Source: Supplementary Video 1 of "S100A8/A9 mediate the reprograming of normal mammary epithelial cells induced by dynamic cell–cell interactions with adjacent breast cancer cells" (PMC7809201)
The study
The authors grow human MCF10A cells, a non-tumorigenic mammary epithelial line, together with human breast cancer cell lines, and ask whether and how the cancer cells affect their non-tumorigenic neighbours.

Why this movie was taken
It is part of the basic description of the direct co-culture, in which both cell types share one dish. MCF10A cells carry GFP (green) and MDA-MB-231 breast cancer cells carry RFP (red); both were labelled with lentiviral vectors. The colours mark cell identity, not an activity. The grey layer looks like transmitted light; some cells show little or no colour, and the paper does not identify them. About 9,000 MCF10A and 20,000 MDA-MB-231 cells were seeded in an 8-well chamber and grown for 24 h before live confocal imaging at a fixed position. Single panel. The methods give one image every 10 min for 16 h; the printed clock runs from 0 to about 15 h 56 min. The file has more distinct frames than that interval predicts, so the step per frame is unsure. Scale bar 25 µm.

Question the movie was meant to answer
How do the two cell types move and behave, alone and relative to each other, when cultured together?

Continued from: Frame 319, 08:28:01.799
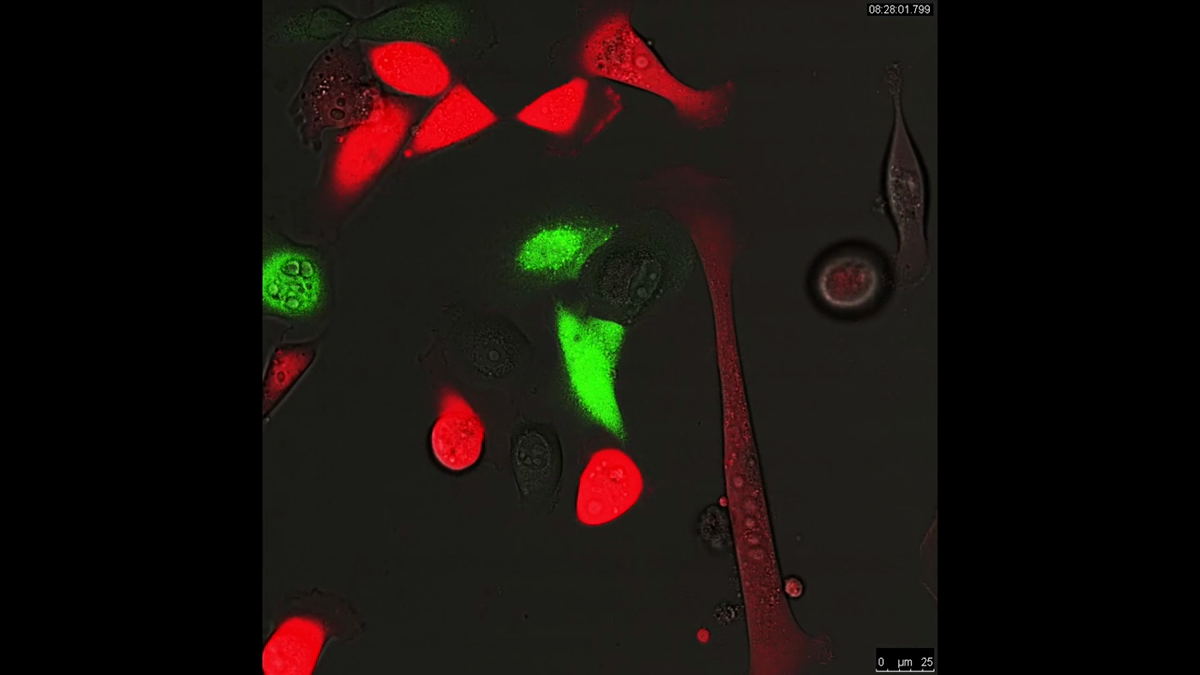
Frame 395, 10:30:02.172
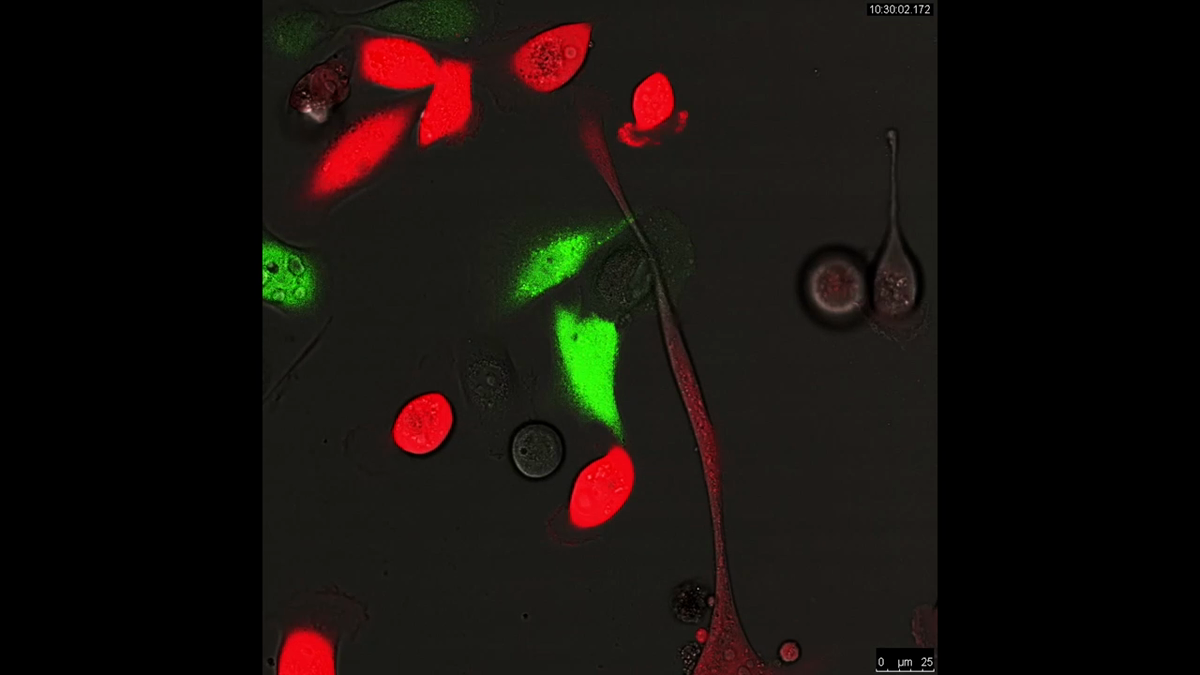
The spindle MDA-MB-231 cell now crosses the vacuolated cell instead of skirting it. Its fan-like front reaches over toward the upper MCF10A cell, and from about 9:15 the process swings sideways by some 30 µm, leaving the vacuolated cell's thin lamella exposed on both sides by 9:45. A side lamella on its shaft then collapses between 10:11 and 10:17, and the middle is drawn thin. Tension straightening a cell anchored at both ends probably explains this; whether it passes over or under is unresolved. The upper MCF10A cell stretches a pointed process to the crossing without recoiling.

The MDA-MB-231 cell below turns its front away by 8:50, then returns to the lower MCF10A cell's tip by 9:30, weakening lasting repulsion there. The lower unlabelled cell rounds between about 10:04 and 10:17, suggesting mitotic entry or detachment.

The presumed daughters separate by about 8:33. One touches another MDA-MB-231 cell with a pointed process; that cell then drops its long arm and rounds, while the daughter moves off, ruffling. The spindle cell at the opposite edge shifts its body forward, then its tail snaps back about 25 µm between 10:28 and 10:30, a recoil rather than a crawl. The former fan cell remains round.

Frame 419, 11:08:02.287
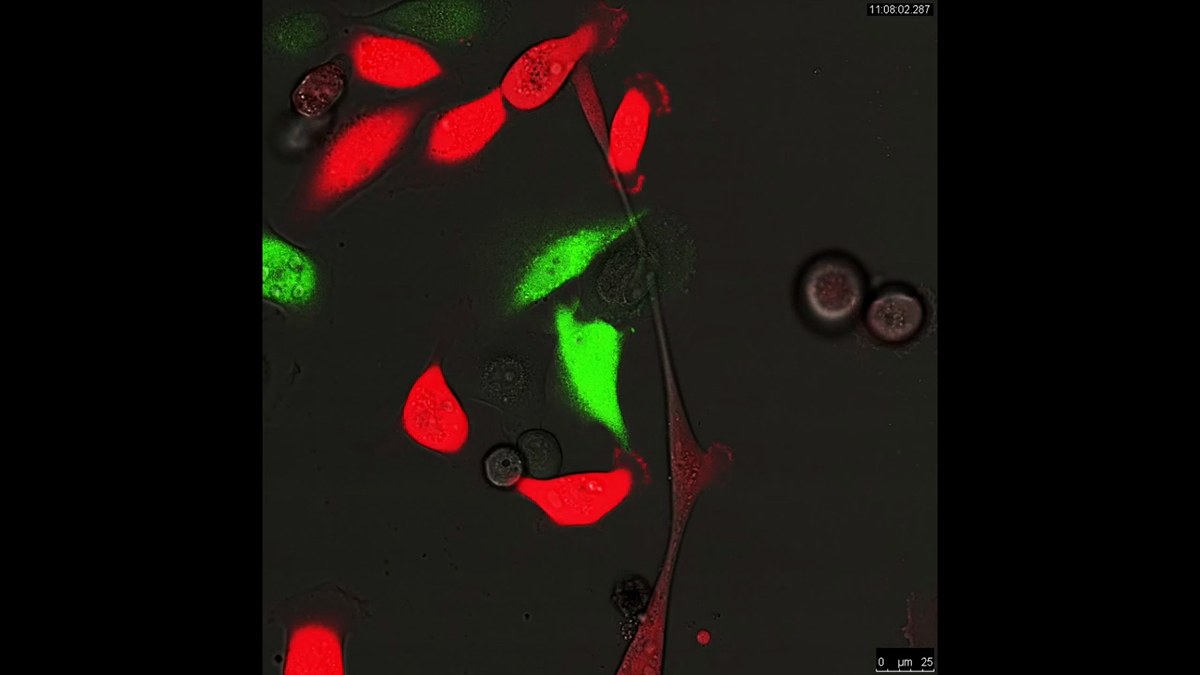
The lower unlabelled cell divides, so its earlier rounding was mitotic entry, not detachment. It is still round at 10:42, deeply furrowed at 10:50 and two daughters by 10:56, fitting actomyosin-ring cytokinesis. One daughter then loses its crisp edge, probably flattening first. Mitosis thus finishes here within about an hour of rounding, making the former fan cell's seven hours round look abnormal.

The MDA-MB-231 cell beside it pulls off the lower MCF10A cell's tip, turns broadside by 10:56, and stretches between a daughter and a new ruffle near that same tip. Such repeated approaches argue against lasting avoidance.

The spindle cell's lower end swings roughly 30 µm, carrying attached round bodies, and a side lamella sprouts from its body. The presumed daughter moves its ruffling to the opposite side, then elongates along the spindle's upper process, perhaps guided by contact.

At the opposite edge, the tailed cell finishes retracting by about 10:42 and rounds up, through contraction or mitotic entry.

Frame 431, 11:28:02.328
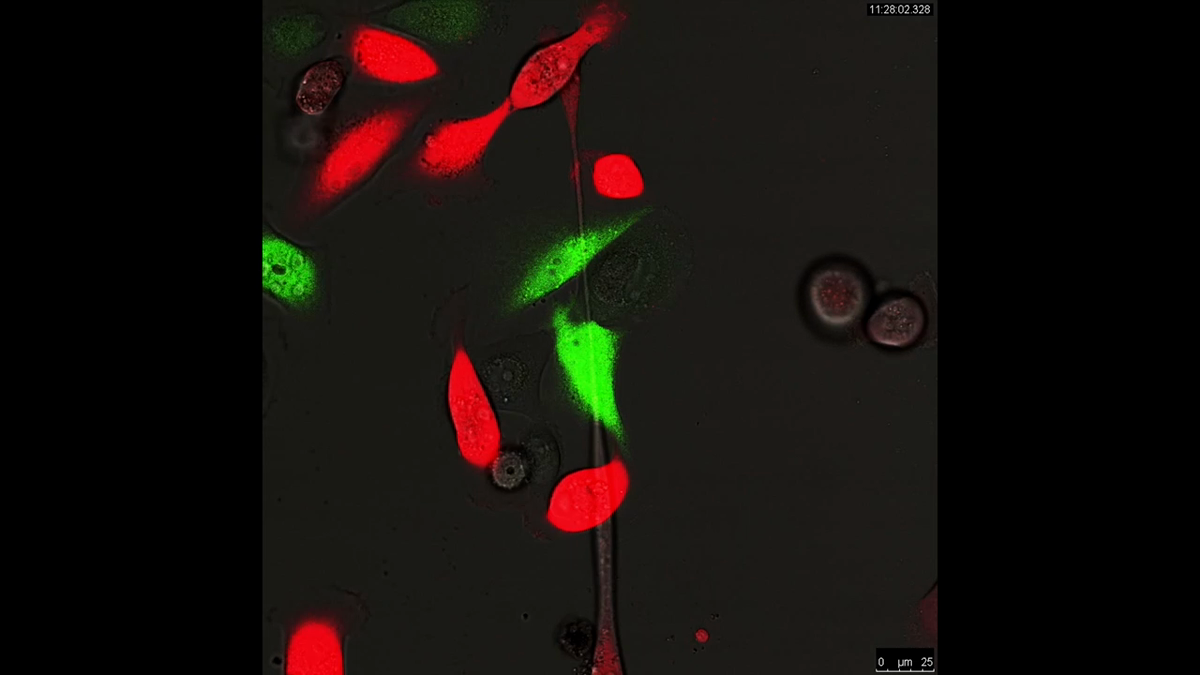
The spindle MDA-MB-231 cell snaps into a straighter line over the island, as expected of a cell under tension and held mainly near its ends. Its side lamella is lost by 11:14. By 11:18 its middle has swept roughly 35–40 µm sideways and lies across both MCF10A cells, which keep their place and shape. Such fast, drag-free crossing favours a strand passing over them, answering the over-or-under question I left open. Probably a side adhesion gave way and stored actomyosin tension straightened the cell; this is not active crawling.

The presumed daughter that had stretched along this process shortens as the process leaves, then becomes compact by 11:22. Loss of a guiding or anchoring surface would explain this, though independent rear retraction could too.

Below the island, the broadside MDA-MB-231 cell meets the strand around 11:14, then pulls its far end off the round daughter and becomes oval. The teardrop cell elongates and reaches that daughter by 11:28. The other daughter keeps flattening, so the two respread at different rates.

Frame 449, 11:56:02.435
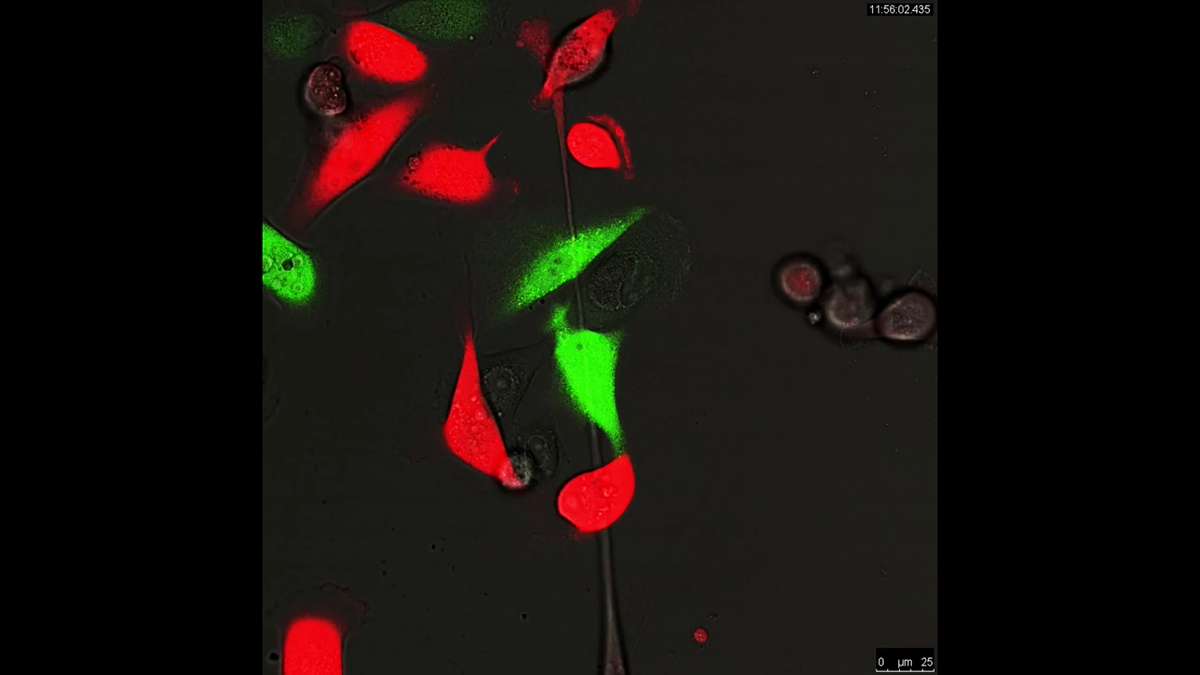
The long-rounded MDA-MB-231 cell away from the island, the former fan cell, ends nearly eight hours in the round with violent lobing. It elongates at 11:36, is two lobed masses by 11:42, and resolves into a smooth round body and a lobed one by 11:52. The rounded cell that lost its tail beside it stays separate throughout, so both bodies come from the fan cell. Elongation before splitting, as in the upper-cluster cell, makes abnormal division after mitotic delay plausible; fragmentation in death is possible until either body respreads.

Above the island, the strand's upper end is now overlapped by the upper MDA-MB-231 cell. From about 11:40 a ragged, weakly RFP-positive sheet with small blebs appears on that cell's far side, probably the strand's leading end emerging from beneath it.

In the upper cluster, the link between one presumed daughter and that same cell thins steadily, then parts between 11:52 and 11:56, leaving a short spike, as expected when a loaded adhesion fails. The compact daughter shifts about 20 µm and builds a crescent ruffle.

Below the island, the teardrop cell overlaps the still-round unlabelled daughter. Both MCF10A cells stay put, though the lower one's corner is being drawn out toward the upper.

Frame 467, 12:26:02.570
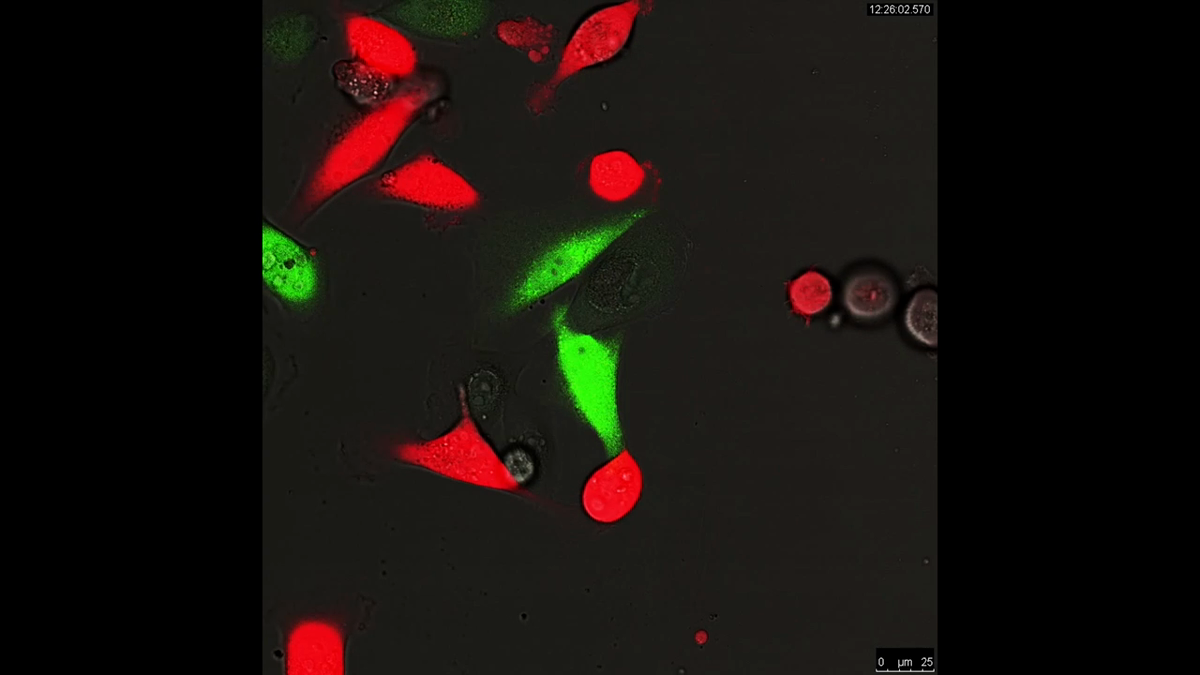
The strand stretched across the island gives way. It is intact at 12:02; by 12:06 its upper segment ends freely above the upper MCF10A cell, and by 12:10 both segments are gone. Recoil after rupture would explain this. At 12:04-12:06 the upper segment seems to run beneath the upper MDA-MB-231 cell into the ragged sheet on its far side. That sheet survives the break as a small, blebbing, separate RFP-positive piece by 12:16, with no nucleus visible. It is therefore probably the spindle cell's severed front, a fragment cut off from its body; a piece shed by the overlying cell is an alternative. Both MCF10A cells keep their place, so the strand was probably not firmly bound to them.

The teardrop cell switches axis: a side lamella appears by about 12:16, then its long upper process recoils by 50–60 µm between 12:20 and 12:26. The new front preceding the collapse suggests that competing adhesion and tension released the old arm.

The compact presumed daughter advances to the upper MCF10A cell's tip and rounds. The former fan cell's lobed product smooths and its partner sprouts short spikes by 12:26, which weakens death, though neither has respread.

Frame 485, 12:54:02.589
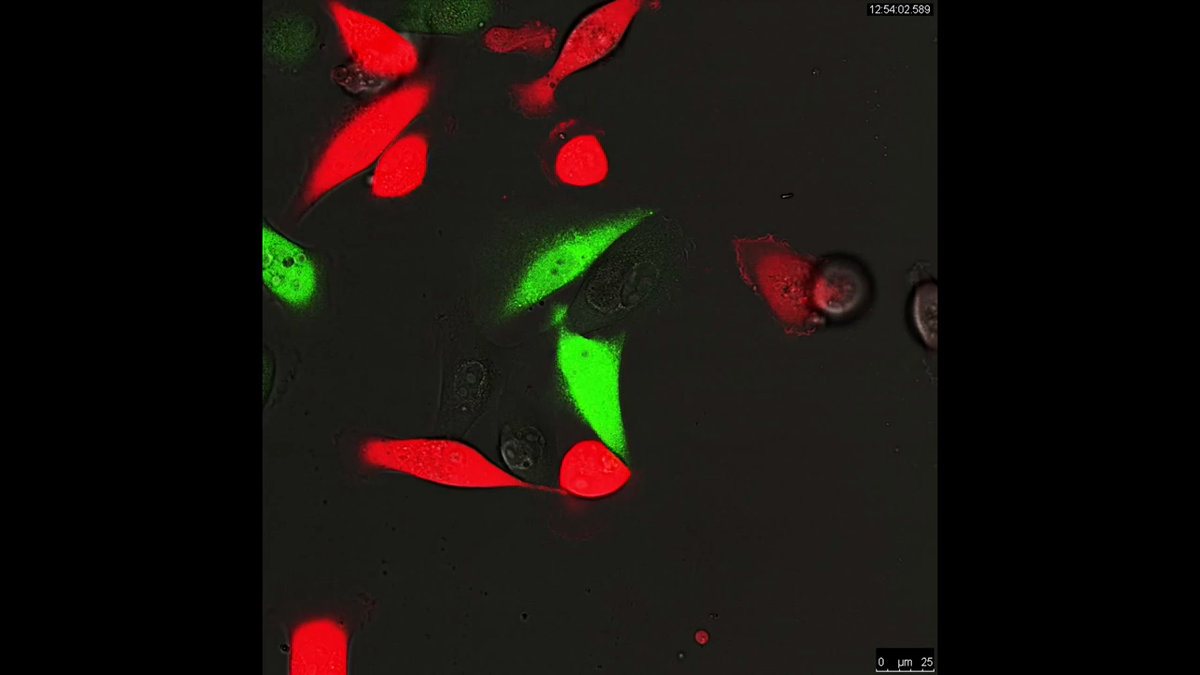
One presumed product of the former fan cell now respreads, so it is alive and abnormal division after mitotic delay becomes likelier than death. This round MDA-MB-231 cell sends out ruffles by 12:30 and by 12:54 has a broad, ruffling lamella on the side facing away from its partner. Its RFP looks dimmer, probably because the flattening cell is thinner. The partner remains round, so its fate is open.

The second unlabelled daughter, still round at 12:40, flattens by 12:50. Both daughters have therefore re-adhered within about two hours of cytokinesis, the second well after the first.

The teardrop cell absorbs its old upper arm and becomes a spindle along its new axis, its tail touching or nearly touching the MDA-MB-231 cell at the lower MCF10A cell's tip. That cell shifts along the MCF10A flank.

The compact presumed daughter switches its ruffle to the opposite side by 12:30 and moves roughly 20 µm away from the upper MCF10A tip; contact-induced repolarization or spontaneous switching could explain this. Both MCF10A cells hold position.

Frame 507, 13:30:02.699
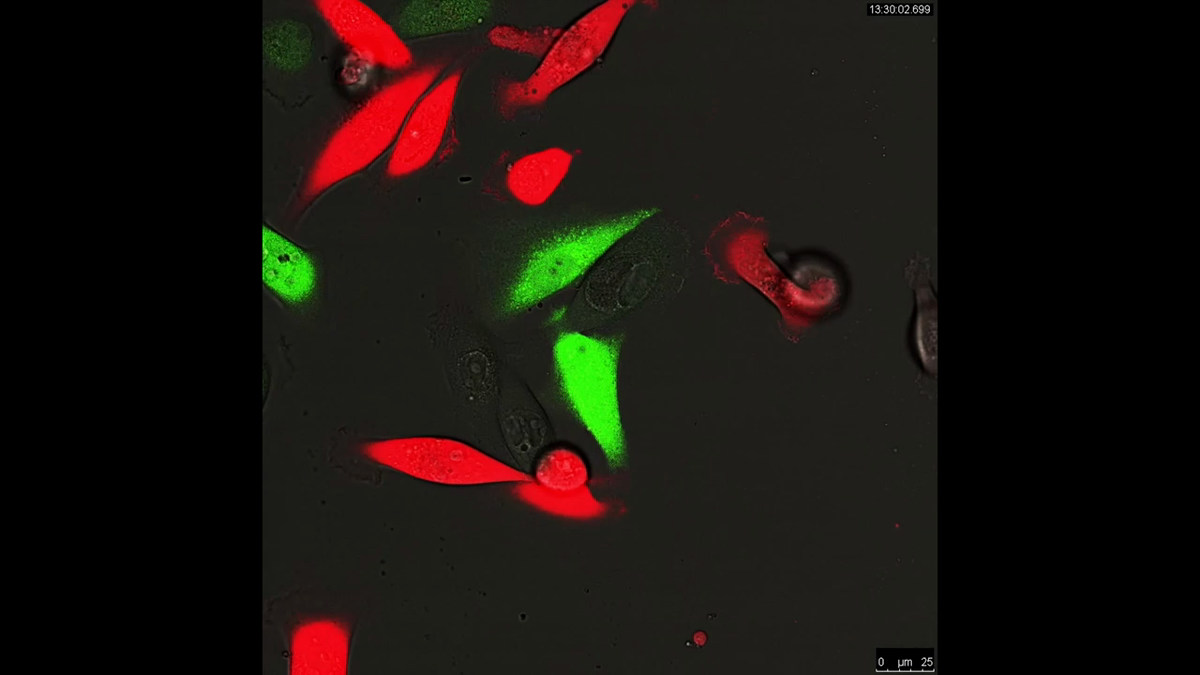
The MDA-MB-231 cell at the lower MCF10A cell's tip lets go while building a front on its free side. A thin RFP-positive lamella reaches beyond it by 13:00. Its body rounds by 13:06 as RFP-filled cytoplasm spreads into the lamella, and it clears the tip by 13:30. Contact-induced repolarization fits, but the cell has returned here before. The spindle's tail stays against it and shortens, suggesting a loose tether.

The former fan cell's flattened product advances about 15 µm, and its round partner moves with it. RFP now hooks continuously from one into the other, so I may have separated them too readily: incomplete cytokinesis, adhesion or overlap are all possible.

The compact presumed daughter rotates its ruffle around one flank and migrates about 20 µm, forming a tapered rear, which favours gradual front steering here. A neighbouring oval MDA-MB-231 cell elongates along another's flank, then ruffles on its free side. The second unlabelled daughter lengthens toward its sister, while both MCF10A cells hold position.

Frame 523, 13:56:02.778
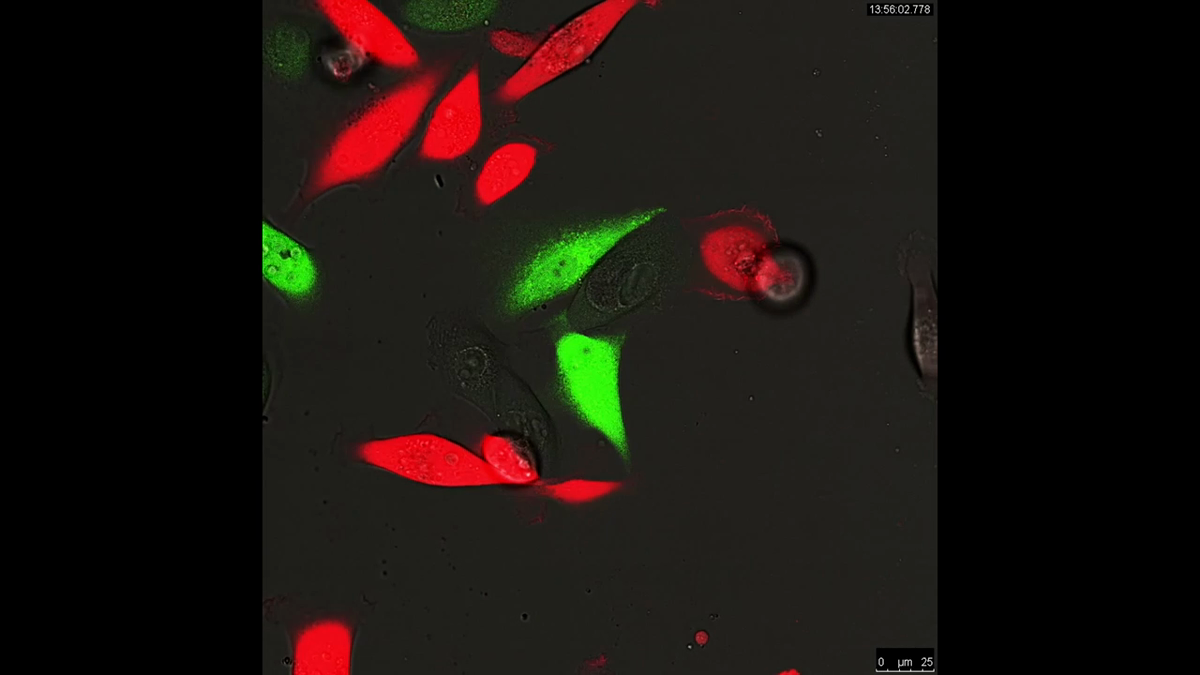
The MDA-MB-231 cell below the island moves against the front I thought it was building. Its round body shifts roughly 25 µm onto the spindle's tail and beside the second unlabelled daughter, while the RFP-filled sheet narrows to a spindle pointing back to the lower MCF10A tip. The sheet filled from beneath this body around 13:00, so it is more likely a part of the same cell, now stretched behind it, than a second cell; overlap prevents certainty.

The former fan cell's flattened product still advances toward the island, and its round partner follows about 15 µm. The RFP-positive extension hooking past the partner withdraws by 13:48, as the flattened body broadens. This coordinated movement favours a mechanical link, through incomplete cytokinesis or adhesion.

In the upper cluster, the oval MDA-MB-231 cell's ruffle reaches the compact presumed daughter's edge around 13:48, and its body then follows, peeling off its neighbour's flank. The daughter loses its tapered rear and turns its long axis, perhaps repolarizing on contact. Both island MCF10A cells hold position, while the short arm from the lower one toward the upper thins and dims.

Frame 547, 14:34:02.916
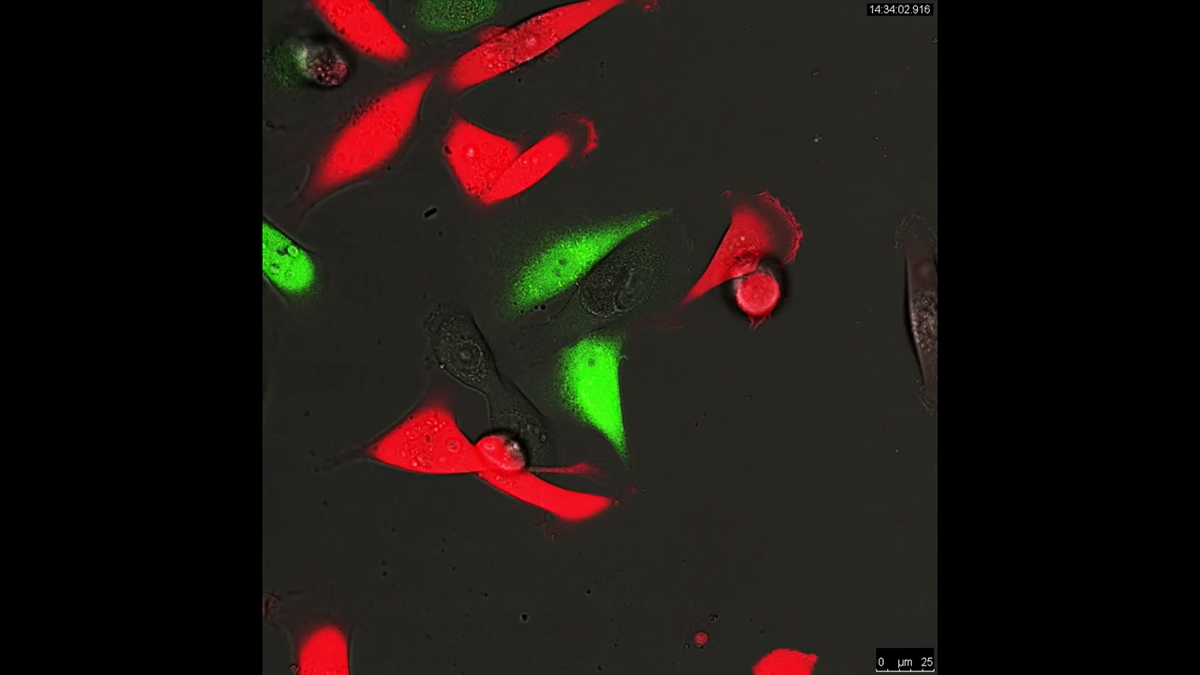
The former fan cell's flattened product reverses its polarity. By 14:20 its island-facing side narrows into a tail ending near the vacuolated cell, while a crescent ruffle builds on the far side, so its advance on the island was not sustained. Contact-induced repolarization or spontaneous front switching could explain this. Its partner shifts about 15 µm beside the tail and shows small RFP-positive ruffles by 14:34, suggesting it is alive and starting to spread.

In the upper cluster, the oval MDA-MB-231 cell retracts its pointed rear by 14:08, then flattens along the presumed daughter's flank. The daughter elongates and ruffles at its free end, as if contact restricts protrusion to open substrate. A neighbouring spindle extends about 30 µm into the vacated space.

Below the island, the RFP-filled sheet thickens and bends, then loses its point at the lower MCF10A tip between 14:20 and 14:28. The round body keeps a thin process of its own alongside; one cell with two processes or two overlapping cells would both look like this. The lower MCF10A cell's arm toward its upper neighbour loses its GFP by about 14:28, probably by retraction. Both island MCF10A cells stay put.

